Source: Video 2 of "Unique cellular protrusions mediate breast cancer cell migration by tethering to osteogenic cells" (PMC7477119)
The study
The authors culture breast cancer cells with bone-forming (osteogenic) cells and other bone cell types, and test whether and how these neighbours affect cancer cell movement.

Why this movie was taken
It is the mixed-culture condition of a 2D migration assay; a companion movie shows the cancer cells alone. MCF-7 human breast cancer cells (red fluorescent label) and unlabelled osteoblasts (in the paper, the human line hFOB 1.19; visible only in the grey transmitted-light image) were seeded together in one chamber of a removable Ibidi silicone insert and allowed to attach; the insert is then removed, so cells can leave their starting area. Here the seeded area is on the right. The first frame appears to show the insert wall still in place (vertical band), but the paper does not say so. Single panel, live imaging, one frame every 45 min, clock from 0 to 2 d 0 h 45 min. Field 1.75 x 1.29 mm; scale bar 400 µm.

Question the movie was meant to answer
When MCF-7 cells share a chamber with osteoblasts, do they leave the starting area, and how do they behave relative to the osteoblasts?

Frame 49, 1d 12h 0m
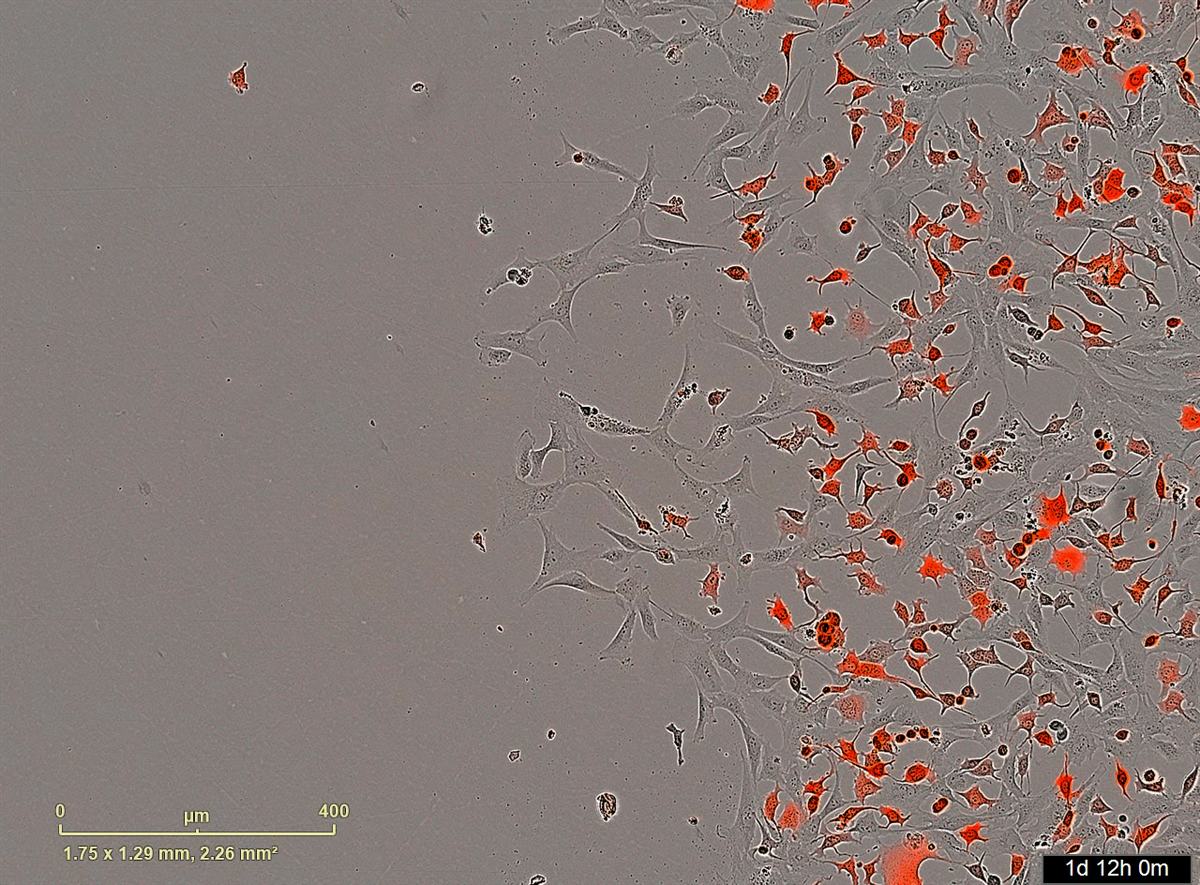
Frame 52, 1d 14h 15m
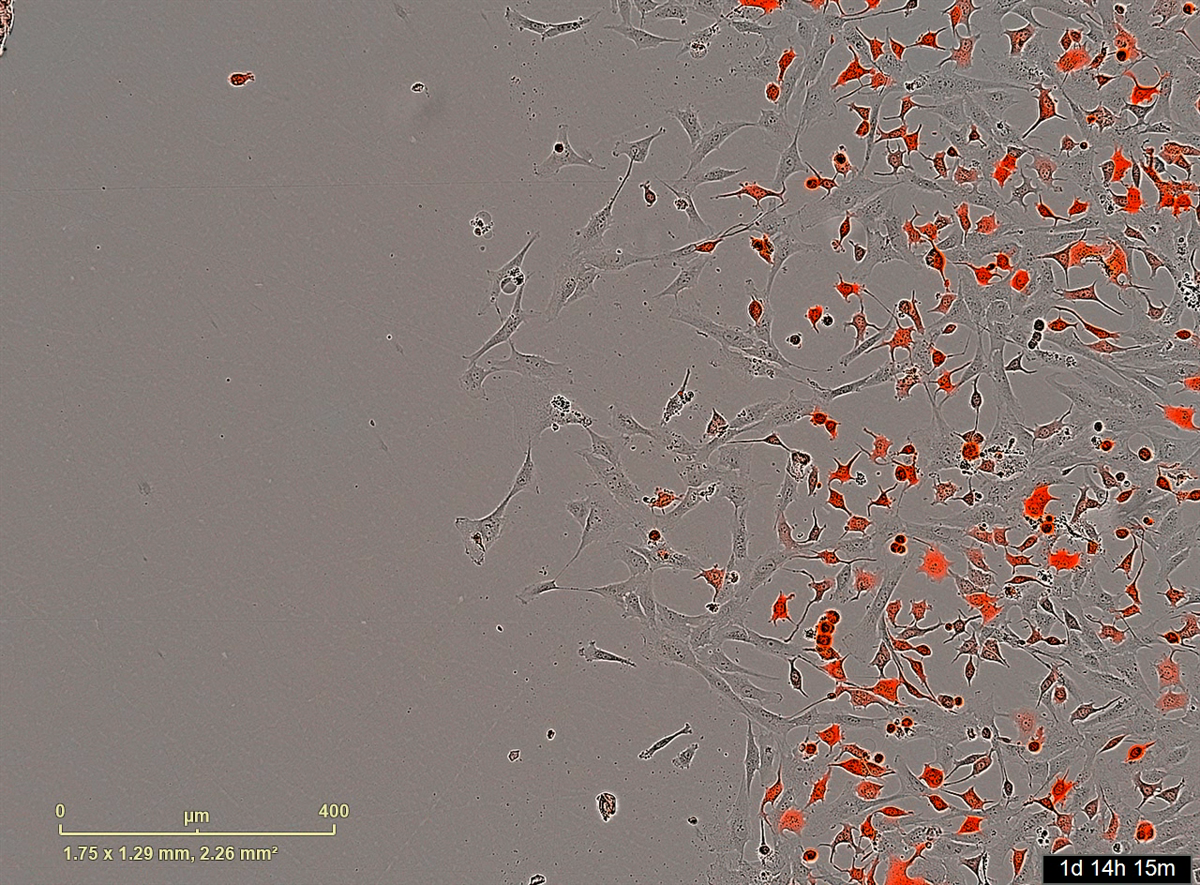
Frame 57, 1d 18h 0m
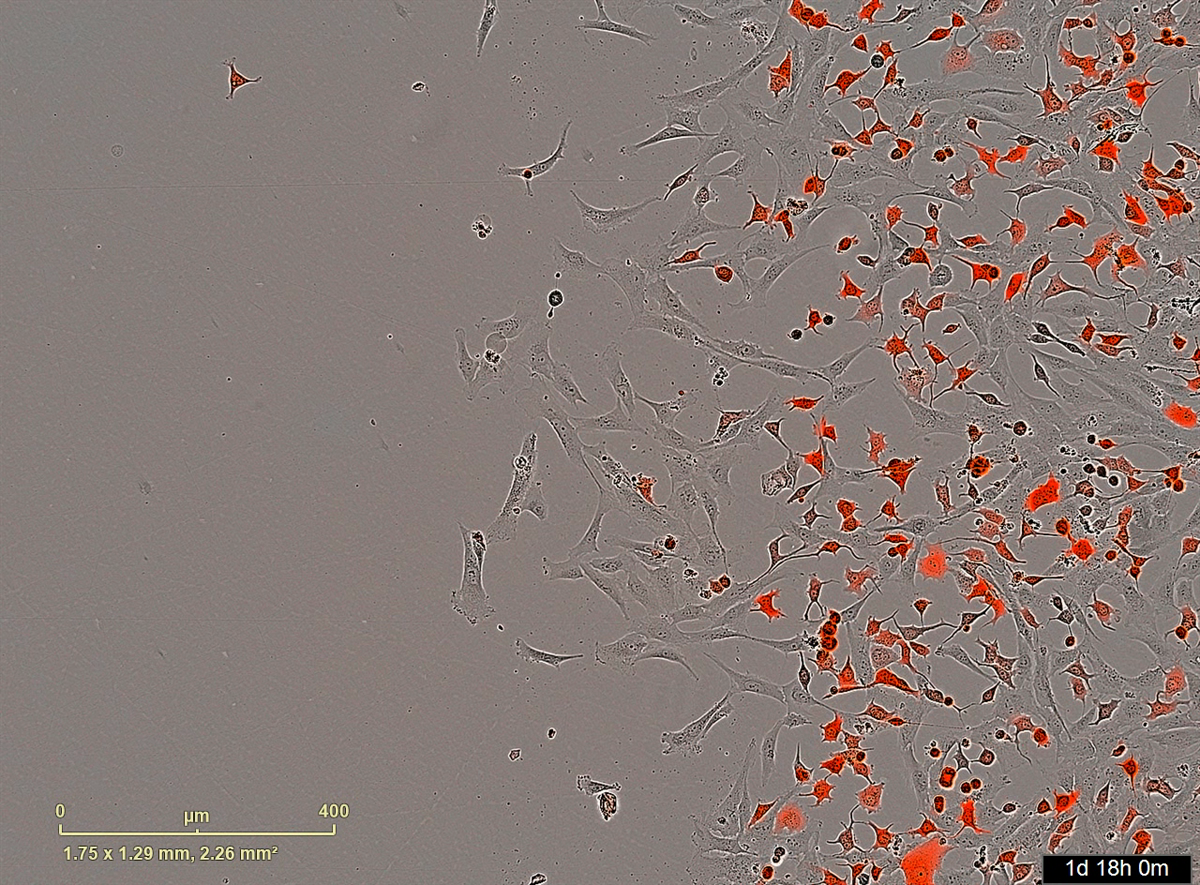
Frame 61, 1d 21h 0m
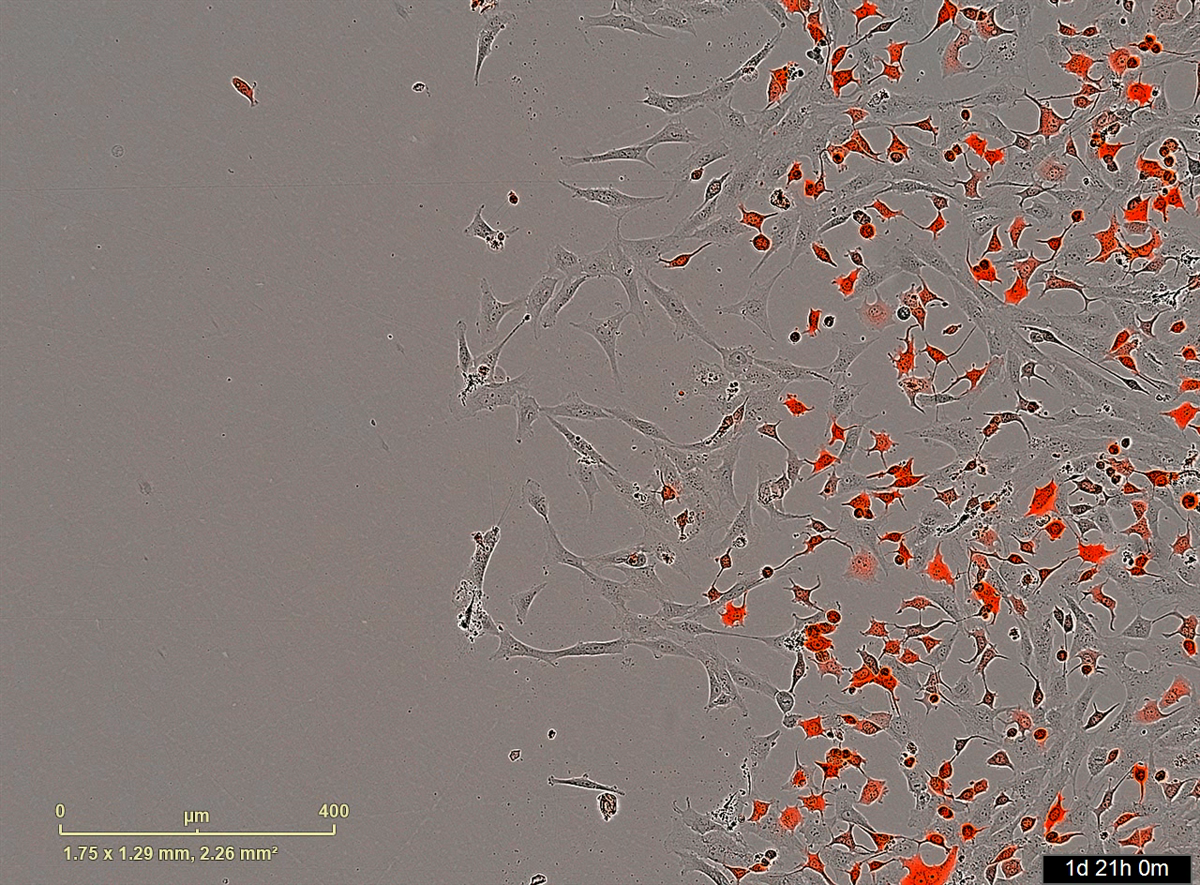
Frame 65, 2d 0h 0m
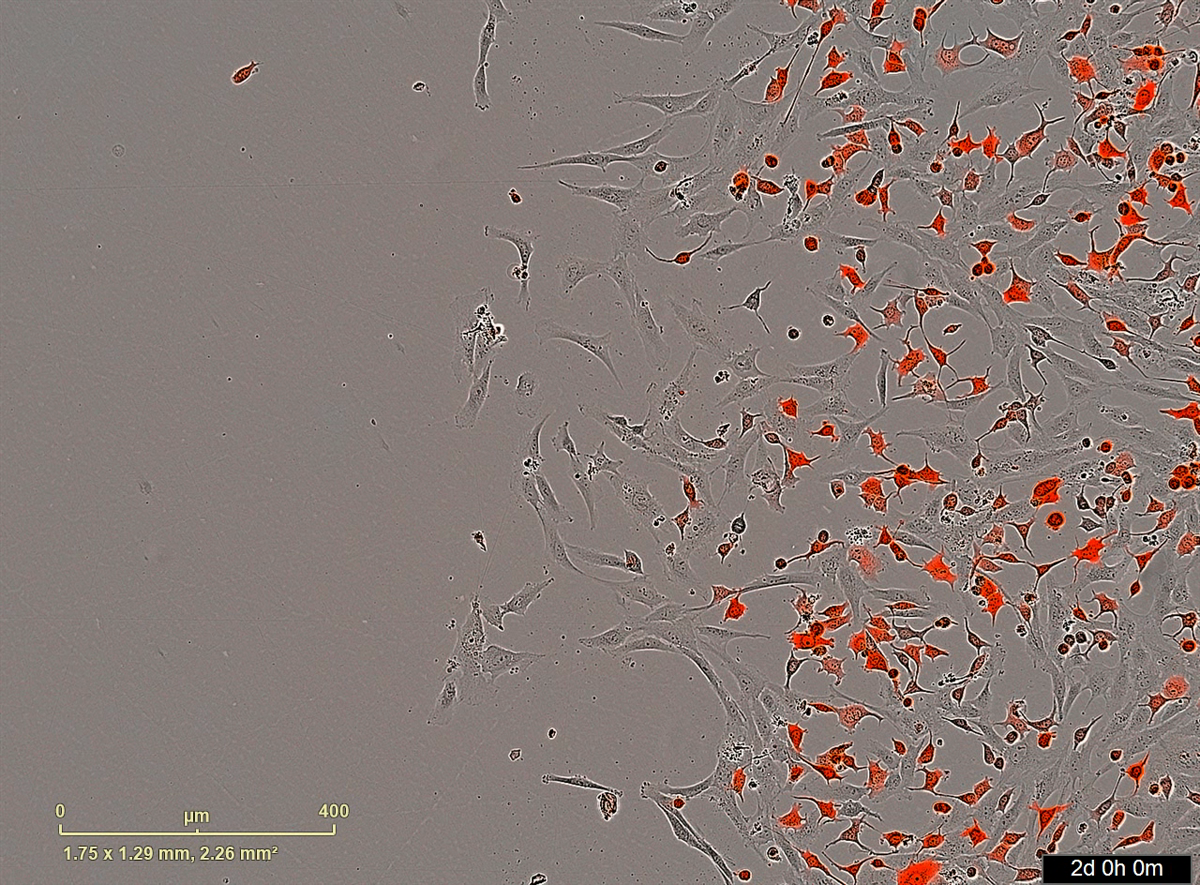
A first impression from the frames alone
Osteoblast exit plateaus along a line that matches the far edge of the removed insert wall. Seen: in frame 1 the wall covers a band roughly 0.45-0.5 mm wide beside the seeded cells. From about frame 51 the farthest osteoblasts stay close to where that band ended. In frames 60-66 several separate outposts are stacked along this line, and some spindles lie parallel to it and slide along it. The notes record the stalled tips and sideways sliding but do not link them to the wall. Inference: the wall footprint may differ in adsorbed protein, silicone residue or surface texture from the plastic beyond it, so the cells treat its far edge as a boundary. Alternatives are coincidence, slowing from loss of neighbours, or death of the leaders. If the footprint matters, migration distances in this assay partly reflect the insert.

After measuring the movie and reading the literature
Bone cells gather where the insert wall ended
In one movie, bone-forming cells spreading into empty space slowed and gathered along the line where the far side of a removed silicone wall had stood: of four leading groups followed, three stayed there for the last 9 to 11 hours and one crossed within about 5 hours.

What cannot be shown comes first. This is one field, and no other opened movie tests the claim: Video 1 shows the wall but its cancer cells never reach the far edge, and four others are close-ups. The cause of the stall is untested.

The seeded area lies right of a silicone wall seen in frame 1. After its removal, osteoblasts move left over the floor it covered. The reader proposed that they stop at the wall's far edge. Seeded cells match between frames 1 and 3 with a 3-pixel shift and no competing match, so the wall line can be placed on later frames to about 5-10 um.

The gathering is there. Of four groups of leaders that could be followed, three reached the line at frames 51-54 and stayed within about 20 um of it to frame 66. The fourth arrived at frame 59 and crossed, reaching about 40 um beyond at the end. In frame 66, 10 of 14 strips have their front within 25 um, two are beyond and two have not arrived. Coverage becomes a step at the line. The leading front moves at 13 um/h, breaks at 39.5 h and levels off 6 um away. Seven strips gained a median of 8 um in the 6 h after arrival, against 37-95 um when started 100-300 um out.

Several measurements weaken this. The crossing group arrived too late to enter the seven-strip test. The comparison with 100 um is not significant (P=0.10), and strips are not independent. The middle front shows little stall. Cells near the front were already wall-parallel before the stall. Two of the three holding groups touch a dead clump or a fixed fleck.

I still favour a leaky border left by the insert, at about 60%, because arrivals at different times share one tilted line and late groups kept advancing until they met it. Whether the border is different conditioning of the floor beyond, or a residue or ridge at the rim, is inference. The wall left denser specks in its footprint, but these stop short of the line.

The paper prints this movie in Supplementary Fig. 1b without remarking on the line, and the Fig. 1b admixed field stops short of it. Its cancer-cell counts are taken flush to the seeded edge, so they are probably little affected (inference). The nearest paper opened, PMC5739469, warns about barrier remnants but shows no cells halting at a far edge. Response to substrate borders is a known kind of behaviour; only its place, the far edge of an insert footprint, is left as new.

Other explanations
Coincidence of a natural spreading limit with the line (about 20%). For: one field, 4 groups, one of which crossed, 9-11 h of contact. Against: staggered arrivals at the same tilted line and a step-like profile.
Leaders held by contact with dead cells or fixed debris, or slowing from age or 0.2% serum (about 17%). For: a dark clump travels with the y 280-440 leaders from about frame 50, and the y 480-640 leader is in contact with a fixed red fleck at about x=478, y=535 from frame 52, with a dying mass there from frame 60. So 2 of the 3 holding groups are confounded. Against: the y 0-115 group holds for 12 frames with no large clump visible beside it until frame 60, and late groups still advance after frame 51.
Registration or segmentation artefact (under 3%): shift about 5 um, stall visible by eye.
Ridge at both wall edges: not established; near-edge orientation signal only 0.1-0.17 and expected from the colony edge anyway.

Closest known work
Nearest opened: PMC5739469, a silicone-rubber barrier for exclusion assays; fibronectin coating looked intact after removal, one rubber type left pieces, and it warns that remnants could interfere with migration. Same concern; it shows no cells stopping at a far barrier edge.
PMC6747784 (opened): half-coated dish barrier assay; closure faster on coated surface, no detected effect of tape residue. Substrate state sets rate; no insert footprint.
PMC10636731 (opened): silicone transferred from stamps lowers cancer-cell adhesion. Would predict a poorer footprint, opposite to what is seen unless residue sits at the rim.
PMC7954790 (abstract opening only): epithelial cells prefer zones of higher fibronectin density.
Left as new: only the position, osteoblasts gathering at the far edge of an insert footprint, in one field.

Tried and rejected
Raw leftmost-pixel fronts were contaminated by static specks and replaced by speck-masked cell masks. Isolated one-frame jumps remain in the zone traces (y 640-780 at frame 51; y 280-440 at frame 40) and are not used. The early arrival at y 180-240 was a dead clump and was dropped. Using the speck field as the boundary was rejected because its left limit is ragged. A matching near-edge barrier was not established. My earlier statement that the stall at y 280-440 preceded any debris there is withdrawn: a clump was already with those leaders.

